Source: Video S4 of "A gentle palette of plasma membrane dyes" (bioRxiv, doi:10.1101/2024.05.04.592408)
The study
The authors make PK Mem dyes, cyanine-based plasma membrane stains with amphiphilic zwitterionic anchors and an attached cyclooctatetraene (a triplet-state quencher). They test them in cell lines, primary cells and brain tissue, and compare them with MemGlow dyes, which have the same fluorophores and anchors but no cyclooctatetraene.

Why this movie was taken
It is a side-by-side comparison of two membrane dyes during long, repeated confocal imaging of live, migrating L929 cells (a mouse fibroblast line). Left panel: cells stained with PK Mem 555. Right panel: different cells stained with MemGlow 560. In both panels the membrane dye is shown in blue (brighter signal towards white) and mitochondria, stained with PK Mito Deep Red, in red (brighter signal towards yellow-white). There are 222 frames, about 96 s apart according to the printed clock, which runs from 00:00:00 to 05:53:36. Scale bars 10 µm.

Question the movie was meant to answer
During hours of repeated imaging, what happens to the cells' movement, shape, membrane and mitochondria with each membrane dye, and does it differ between the two?

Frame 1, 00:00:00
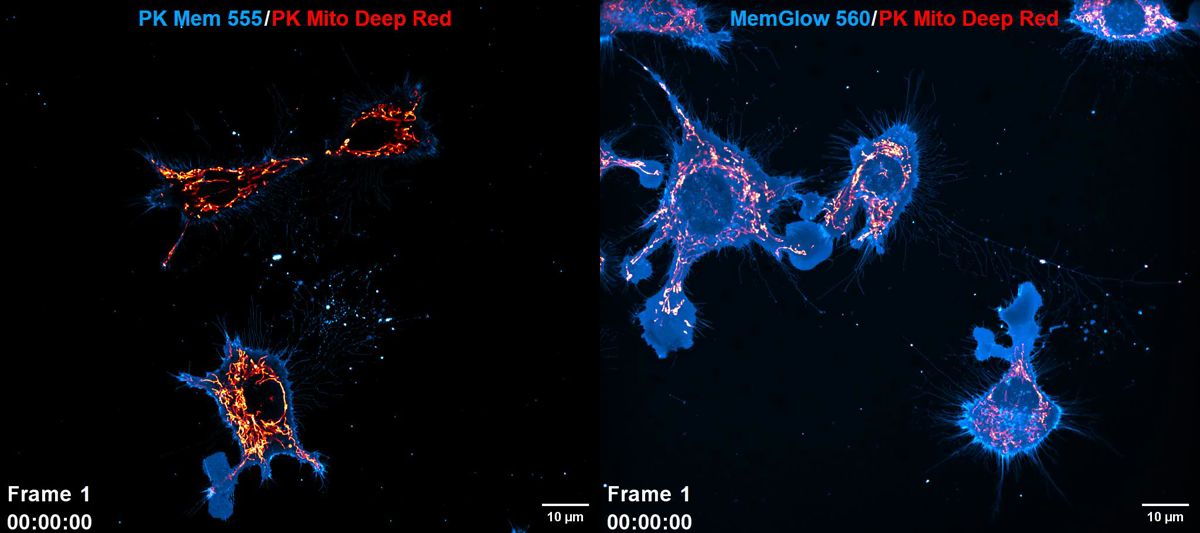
These are mouse fibroblasts that crawl by pushing out thin, actin-driven lamellipodia, gripping the substrate, and pulling the rear along, while mitochondria travel on microtubules and supply ATP. Each membrane dye sits in the plasma membrane and traces this machinery. Repeated excitation can drive a dye into its triplet state, which passes energy to oxygen; the resulting singlet oxygen can oxidise lipids and proteins. PK Mem's cyclooctatetraene should quench that state, and MemGlow lacks it, so the experiment asks whether membrane photodamage eventually stops movement or disrupts mitochondria.

At the start, both groups look alive and motile. The lower PK Mem cell extends a flat lamella on a narrow stalk, while its opposite side trails fine retraction fibres toward a patch of bright puncta, probably migrasomes left along its earlier path. Its mitochondria form long, branched tubules around an unstained nucleus and enter the protrusions, as expected of a healthy, polarised network. The MemGlow cells also bear paddle-like lamellae, many fine fibres and thread-like mitochondria, with no blebbing or general rounding. MemGlow signal is stronger across their cell bodies, but dye loading, uptake or display scaling could explain that, so each group is best judged against its own starting state.

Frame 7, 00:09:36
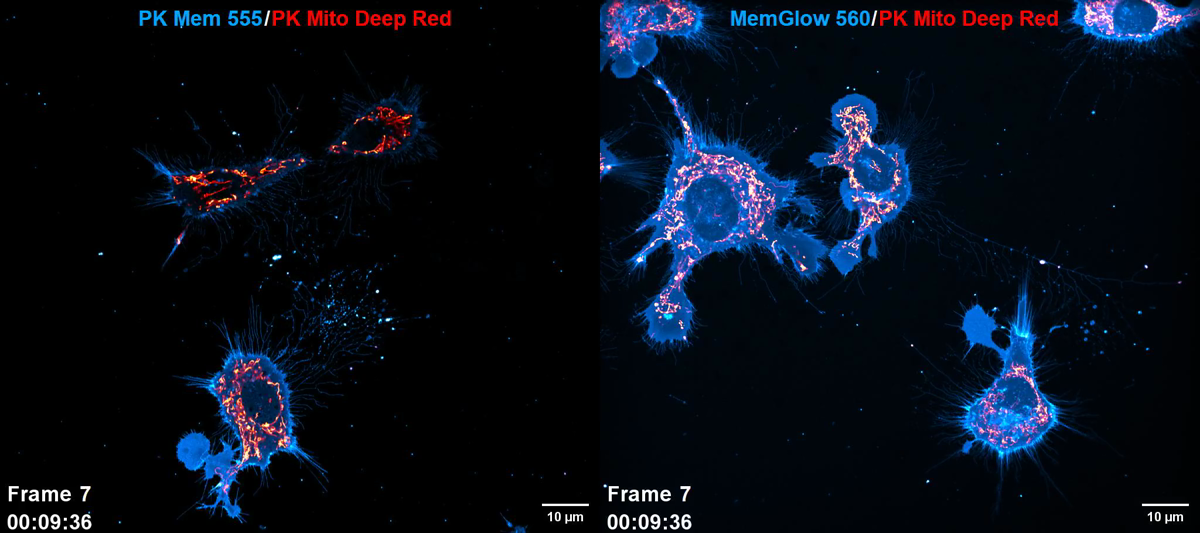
Both groups are still remodelling their protrusions vigorously, so actin assembly and contractility appear intact. In the MemGlow pair, the smaller cell repolarises: within about 3 min it withdraws the mitochondria-filled arm facing its large neighbour, while a new lamella spreads at its upper pole. Mitochondria crowd into that lamella a few minutes later, which suggests that actin opens the protrusion and microtubule transport then fills it. The neighbour's paddle first advances toward this arm, then shrinks and becomes ragged. Contact repulsion could explain both retreats, but spontaneous lamella turnover is equally possible. The lower MemGlow cell narrows one lamella into a fibrous spike.

The lower PK Mem cell likewise splits its old lamella, with a new rounded lobe growing beside a shrinking remnant. Its flat membrane grows about 1.5 times brighter while MemGlow lamellae stay level, so PK Mem is probably still loading. Its mitochondria now look dimmer and shorter, and some in the large MemGlow cell look shorter too. Dimming may be PK Mito bleaching, focus drift or lower membrane potential. Neither group shows clear membrane-dye toxicity yet.

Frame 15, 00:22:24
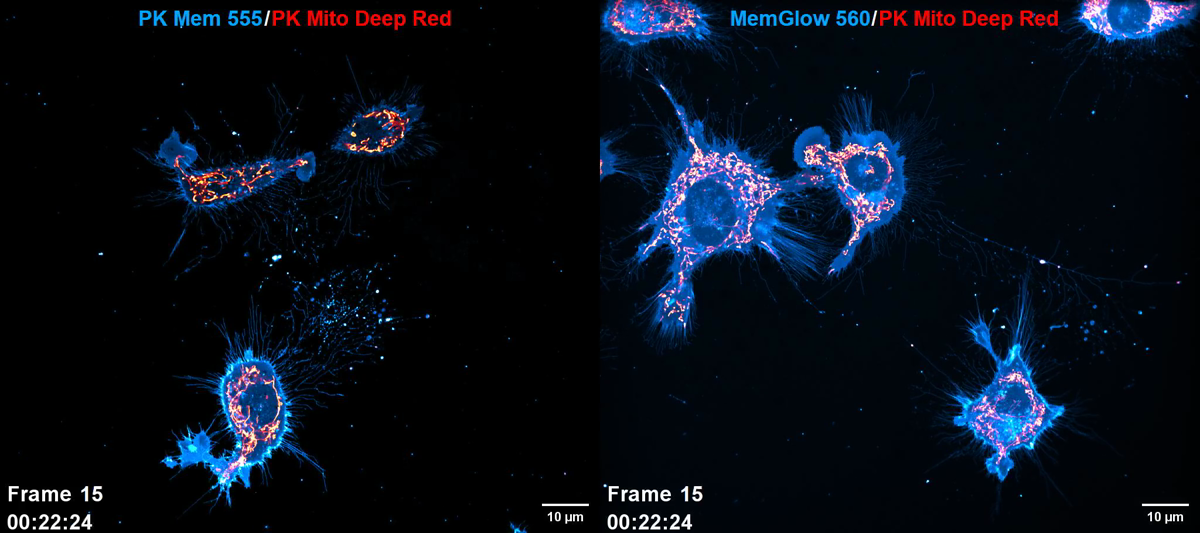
Both groups keep turning protrusions over, so adhesion, actin assembly and contractility still work under both dyes. In the MemGlow pair, the large cell's paddle collapses into a fan of retraction fibres, its tips still anchored, while a narrow arm grows toward the smaller cell and mitochondria enter it. The smaller cell abruptly pulls back its far lamella between about 16 and 18 min, drawing the mitochondria inward. It spreads a lamella toward the arm, but once they meet, its active edge shifts to a neighbouring lobe, which mitochondria fill. That redirection could be local contact inhibition, yet the arm stays, so contact does not simply repel both cells.

The PK Mem cells behave similarly: the lower cell's round lobe shrinks to a spiky remnant, while an upper cell loses mitochondria from its thin tail and opens lamellae at both ends.

PK Mem mitochondria brighten again, with fluctuations, so the earlier dimming was probably focus drift, not bleaching or lasting depolarisation. In the large MemGlow cell many still look short, without clear collapse.

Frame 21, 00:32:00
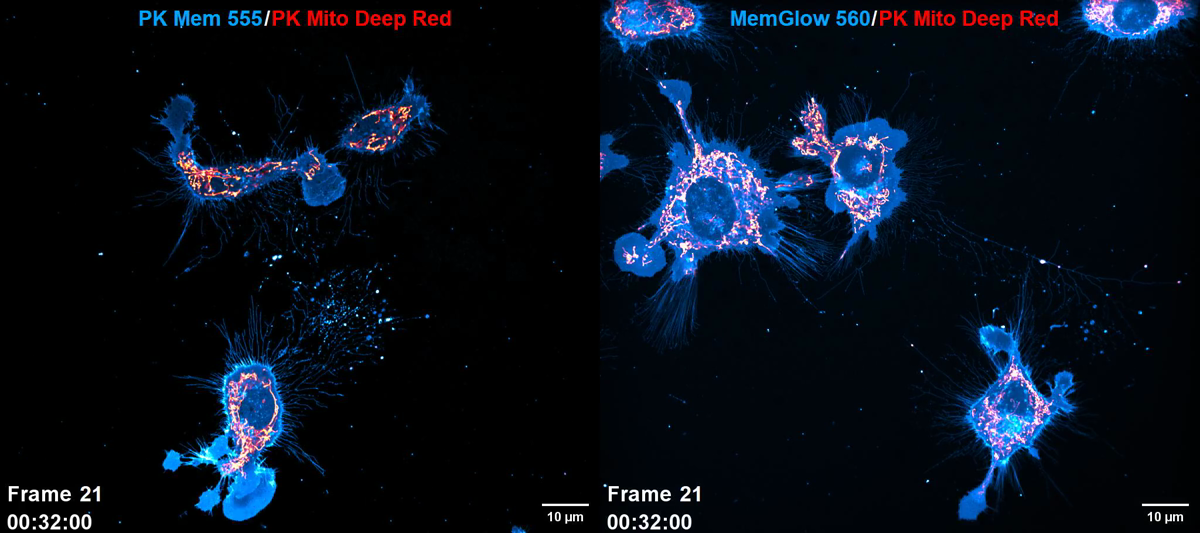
Both groups keep replacing one protrusion with another, so neither dye has visibly impaired motility. In the large MemGlow cell, one arm pulls its mitochondria back to the body, leaving an anchored fan of fibres, while a nearby thin process opens into a round lamella in about 6 min. A mitochondrion already sits in that process before it spreads, and more follow. This qualifies the earlier sequence: mitochondria need not wait for a lamella to open, although microtubules probably still carry them.

The smaller MemGlow cell's lobe near this neighbour loses its clear lamellar rim and shrinks around its mitochondria, as a broad lamella spreads on its far side. Contact-guided repolarisation fits, but so does ordinary competition between fronts.

The lower PK Mem cell likewise spreads a new rounded lamella beside its old remnants, and the elongated upper cell extends lamellae at both ends, probably competing fronts. Mitochondria in all three PK Mem cells dim and recover together, favouring focus drift over depolarisation.

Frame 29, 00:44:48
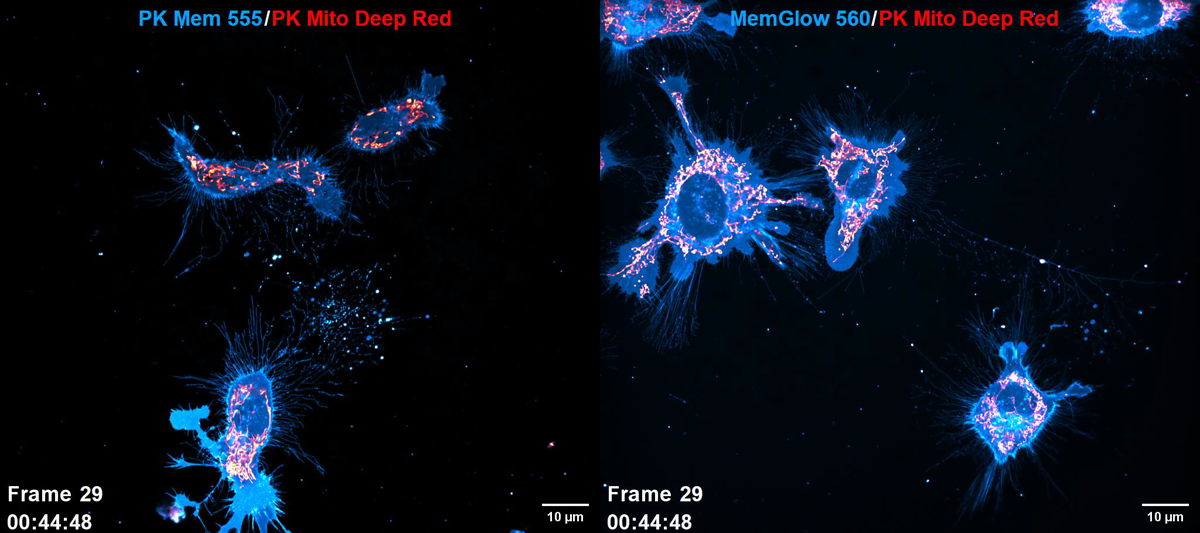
Both groups still coordinate protrusion, retraction and mitochondrial transport, so neither dye has yet arrested motility. The smaller MemGlow cell repolarises twice. Its mitochondria-filled lobe near the neighbour is pulled into the body between about 34 and 37 min, probably by actomyosin contraction once its adhesions yield, leaving fibres behind. The broad far-side lamella then shrinks while a thin process on another side opens into a rounded lamella, and mitochondria stream in by 45 min. Since the far-side front did not last, competition among fronts now seems as important as contact repulsion.

The large MemGlow cell feeds mitochondria into its round lamella, whose edge then turns ragged; a few mitochondria at the tip look bead-like, possibly early fragmentation. The lower MemGlow cell withdraws a long process between 40 and 43 min.

In the lower PK Mem cell, the rounded lamella likewise expands, then turns spiky while mitochondria crowd its base. Mitochondria in the upper PK Mem cells dim at 43 min and partly recover, again suggesting focus drift.

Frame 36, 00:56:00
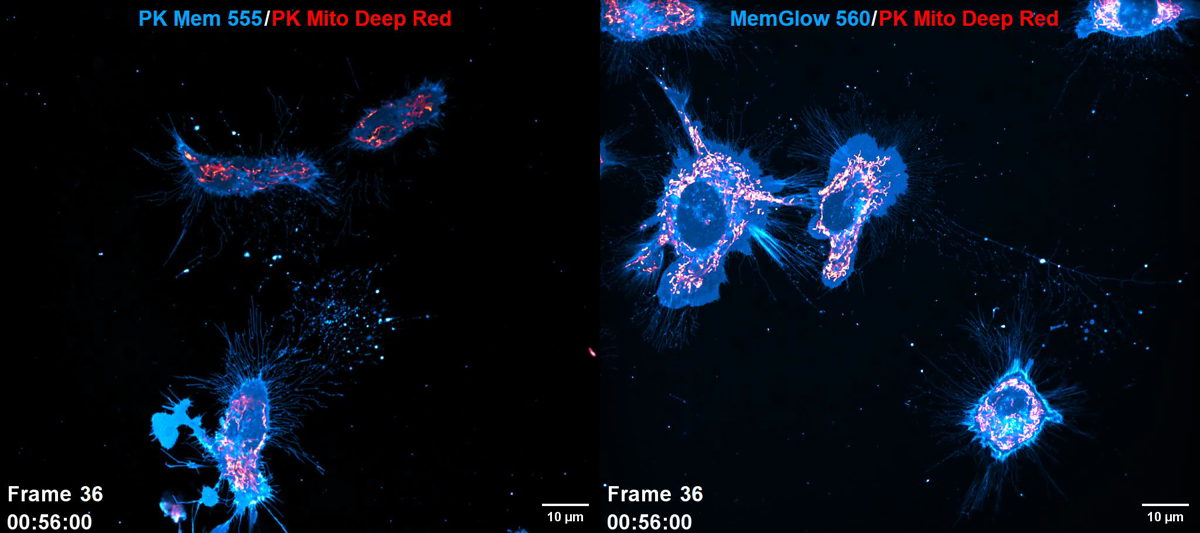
Both groups still exchange fronts, but the larger new lamellae now form under MemGlow, so there is still no sign that it slows motility. The large MemGlow cell shifts its front to a neighbouring site: a small stub opens into a broad lamella by about 54 min and mitochondria fill its base, while the older, mitochondria-rich lamella shrinks. Fronts probably compete for actin regulators and membrane. Processes facing the neighbour collapse into bright, anchored retraction fibres, though the contacting arm persists.

The smaller MemGlow cell pulls in its mitochondria-filled upper corner, then spreads a wide lamella there from about 48 min, over ground still holding its fibres; its opposite lobe narrows. The lower MemGlow cell withdraws its processes and becomes compact, without obvious blebbing.

In PK Mem, both upper cells lose end lamellae, and the lower cell's front shrinks while a side lobe remodels. Mitochondria in the upper cells dim again from 54 min; focus drift remains likely, but recovery is not yet visible.

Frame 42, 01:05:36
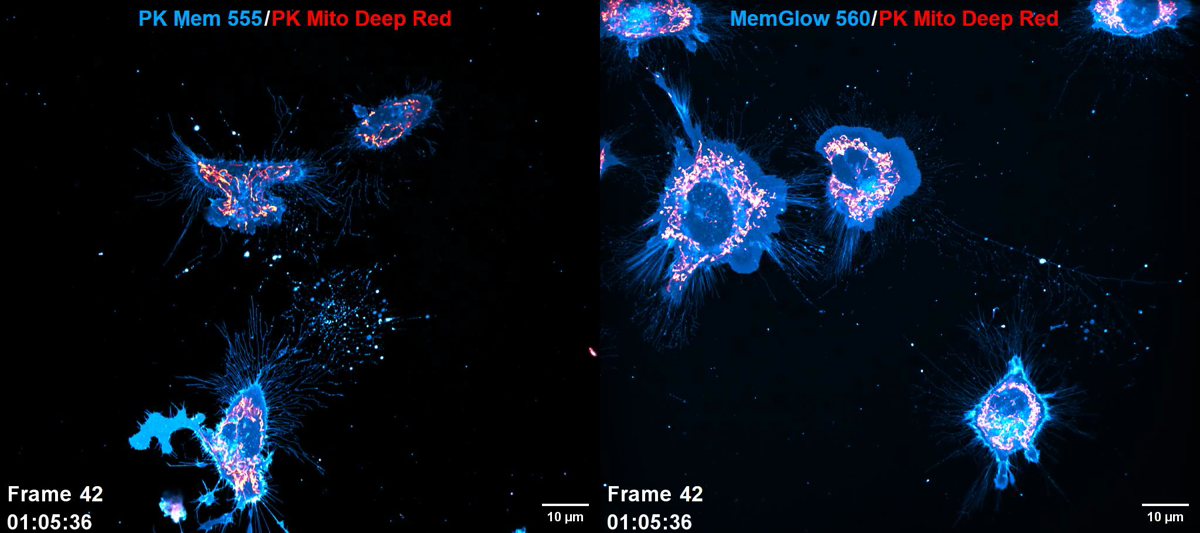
Both groups still repolarise, so neither dye has clearly impaired motility. The smaller MemGlow cell shows a nearly complete front-rear switch: its mitochondria-filled lobe tapers, then pulls into the body by about 62 min, leaving retraction fibres, while the opposite lamella widens into a smooth crescent. Rear contraction probably supports this front by releasing membrane and strengthening polarity.

The large MemGlow cell draws mitochondria out of its contacting arm by 59 min, and the arm then dwindles to fibres, so the contact was long-lived but not permanent. Its former front narrows, as a rounded lamella opens from 62 min among older fibres facing the neighbour's vacated side. The compact lower MemGlow cell extends small blunt projections, either renewed protrusions or blebs.

In PK Mem, the elongated upper cell sprouts a side lobe at 59 min that already holds a mitochondrion; more follow by about 62 min as it broadens, turning a bipolar cell tripolar. Here mitochondria enter almost as soon as the lobe opens. The upper cells' mitochondria brighten again by 65 min, which argues against lasting depolarisation or bleaching.

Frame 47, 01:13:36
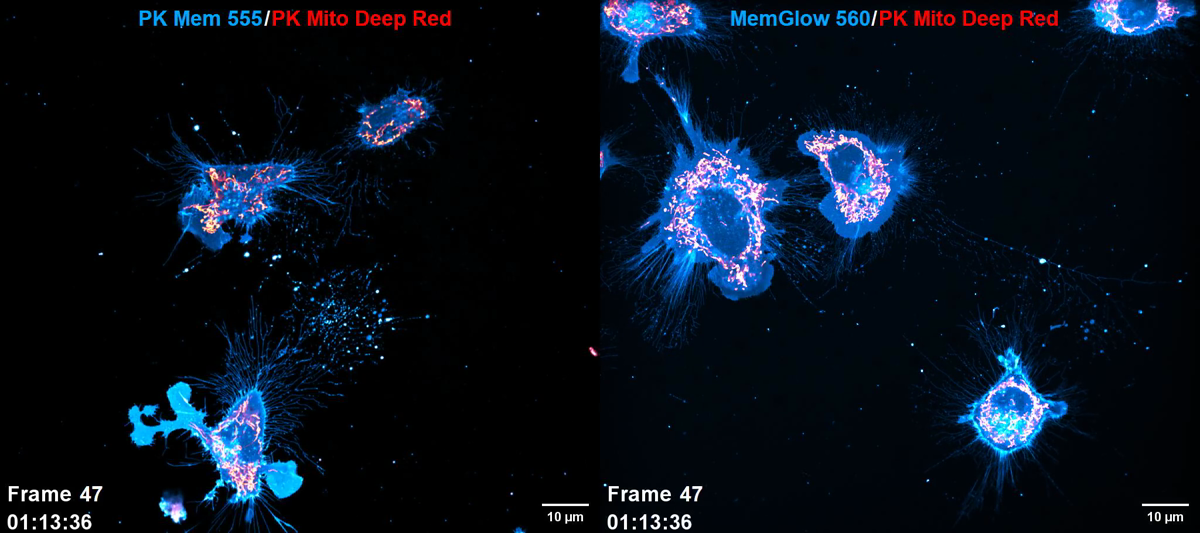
Fronts in both groups still last only minutes, and cells keep rebuilding them elsewhere, so protrusive activity persists under both dyes. The lower PK Mem cell buds a rounded lamella opposite its old side arm at about 69 min and enlarges it steadily. Meanwhile the old arm thins at its far end as a fresh lobe grows near its base. Only one short mitochondrion enters the new lamella, at its neck from about 72 min, so it probably expands on local actin assembly fuelled by diffusing ATP or by glycolysis, which dominates in podocyte lamellipodia (PMC4683464). In the upper, tripolar cell, a neighbouring lamella opens from 69 min and mitochondria crowd its base as the previous lobe dwindles.

The large MemGlow cell pulls in its mitochondria-filled lower process by 69 min, while its lamella shifts around to the lower edge and mitochondria fill its base. The smaller cell's crescent becomes ragged and retracts, as another lamella spreads below; its apparent front-rear switch was therefore transient. The compact cell's blunt projections change slowly, one withdrawing, which fits weak protrusions better than rapid blebbing.

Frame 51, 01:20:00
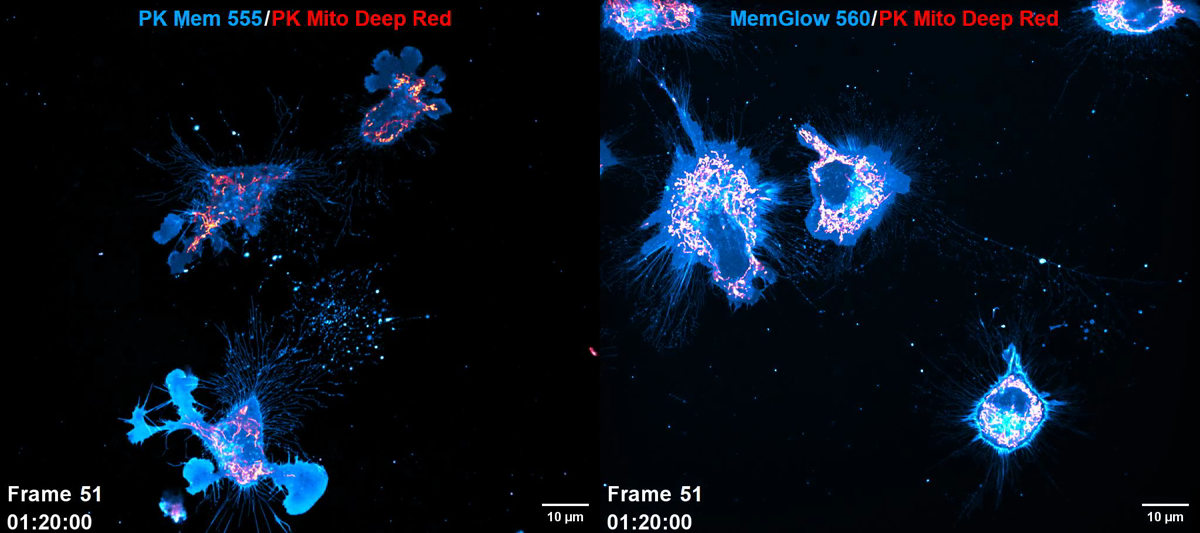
Both groups keep remodelling, but new fronts now spread most strikingly under PK Mem. The compact upper PK Mem cell, which had lost its end lamellae, opens a lamella at one pole from 75 min; mitochondria reach its base by 78 min, and by 80 min the front is a cluster of lobes. The tripolar cell's lamella also splits, with mitochondria extending into one lobe while another shrinks to spikes. Arp2/3-driven actin assembly probably persists locally while the edge between lobes stalls.

The lower PK Mem cell enlarges its newest lamella and adds another lobe as its forked arm thins. The same single mitochondrion stays near the large lamella's base while the sheet keeps spreading beyond it, so a local mitochondrial supply does not seem to limit its growth.

In the large MemGlow cell, the nucleus shifts toward the lower front and most mitochondria gather behind it, but that front shrinks. Its smaller neighbour tapers one corner into a mitochondria-filled arm while spreading lamella elsewhere. The compact cell withdraws its side projections.

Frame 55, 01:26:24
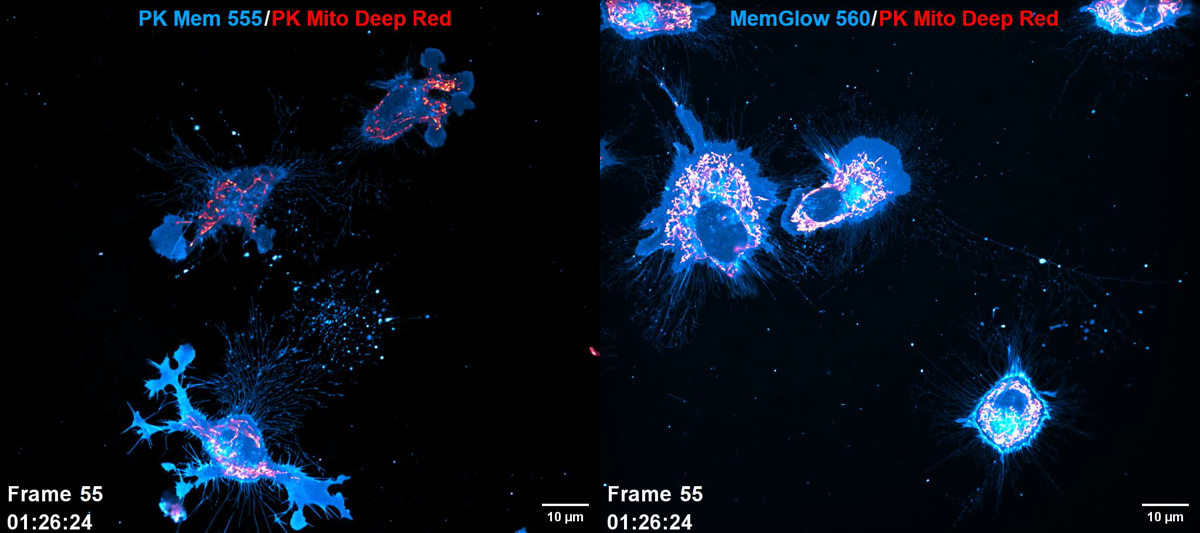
Both groups still repolarise, but the clearest shift is under MemGlow. The smaller cell's mitochondria-filled arm thins, then mostly pulls into the body by 86 min, leaving retraction fibres, while its far-side lamella swells into a broad crescent. Its nucleus elongates along the new axis and lies behind a bright perinuclear MemGlow cluster, probably internalised dye in endosomes or Golgi. Nucleus behind, membrane-trafficking centre toward the front is typical of polarised fibroblasts, although a thin lamella also advances toward the large neighbour.

In that neighbour, the lower front withdraws and the nucleus rounds up, as expected if a narrow, tensed protrusion had been squeezing it. Many mitochondria remain thread-like, which weakens my worry about early fragmentation.

In PK Mem, the lower cell's smooth lamella breaks into ragged lobes from about 83 min, so that front also proved short-lived. The tripolar cell enlarges one rounded lobe as mitochondria leave its neighbour; the compact upper cell's mitochondria push into side lobes. Neither dye shows clear toxicity.

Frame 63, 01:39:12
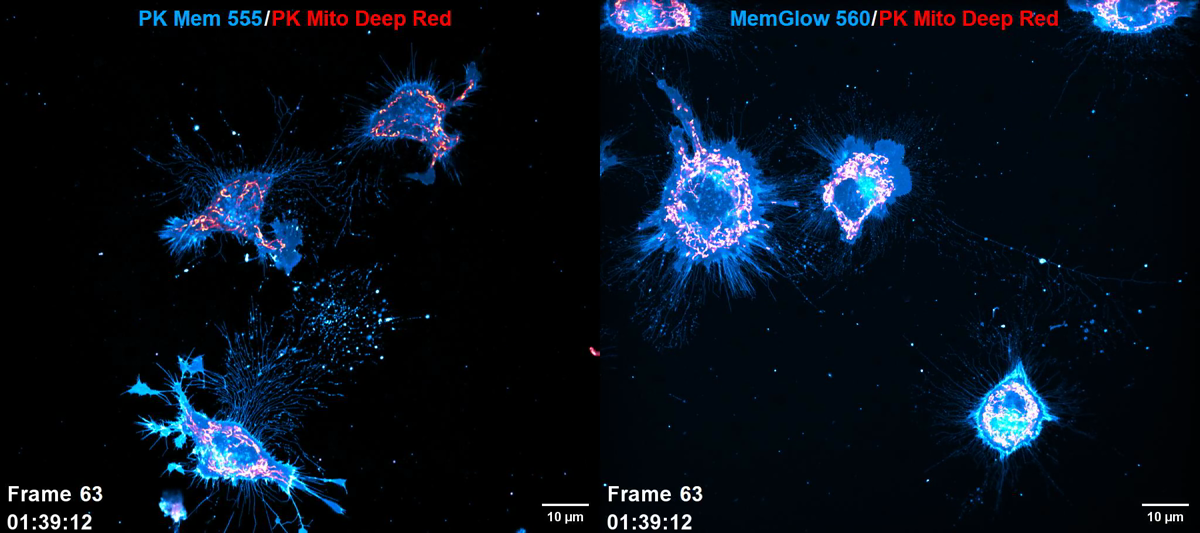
Retraction now outweighs new spreading in both groups, more uniformly under MemGlow. The smaller MemGlow cell withdraws its edge facing the neighbour, shrinks its far-side crescent and rounds its nucleus, so the polarised axis collapses. It opens a small lobe below near 97 min, but this is gone by 99 min. The large cell replaces much of its broad edge with radial fibres around a central nucleus and ring of mitochondria, although mitochondria still enter its long upper arm. The compact cell barely changes. This is a possible first hint of slowing, but higher contractility or ordinary pausing would look similar.

In PK Mem, the tripolar cell exchanges fronts: one lobe receives mitochondria by 91 min, then turns spiky, while the opposite lobe swells until about 97 min with mitochondria already inside. The compact upper cell's mitochondria-filled lobe grows until 94 min, then collapses within about 3 min. Local mitochondria therefore do not guarantee a lasting front; adhesion loss or contraction probably dominates. The lower cell's large lamella collapses to spikes by 91 min.

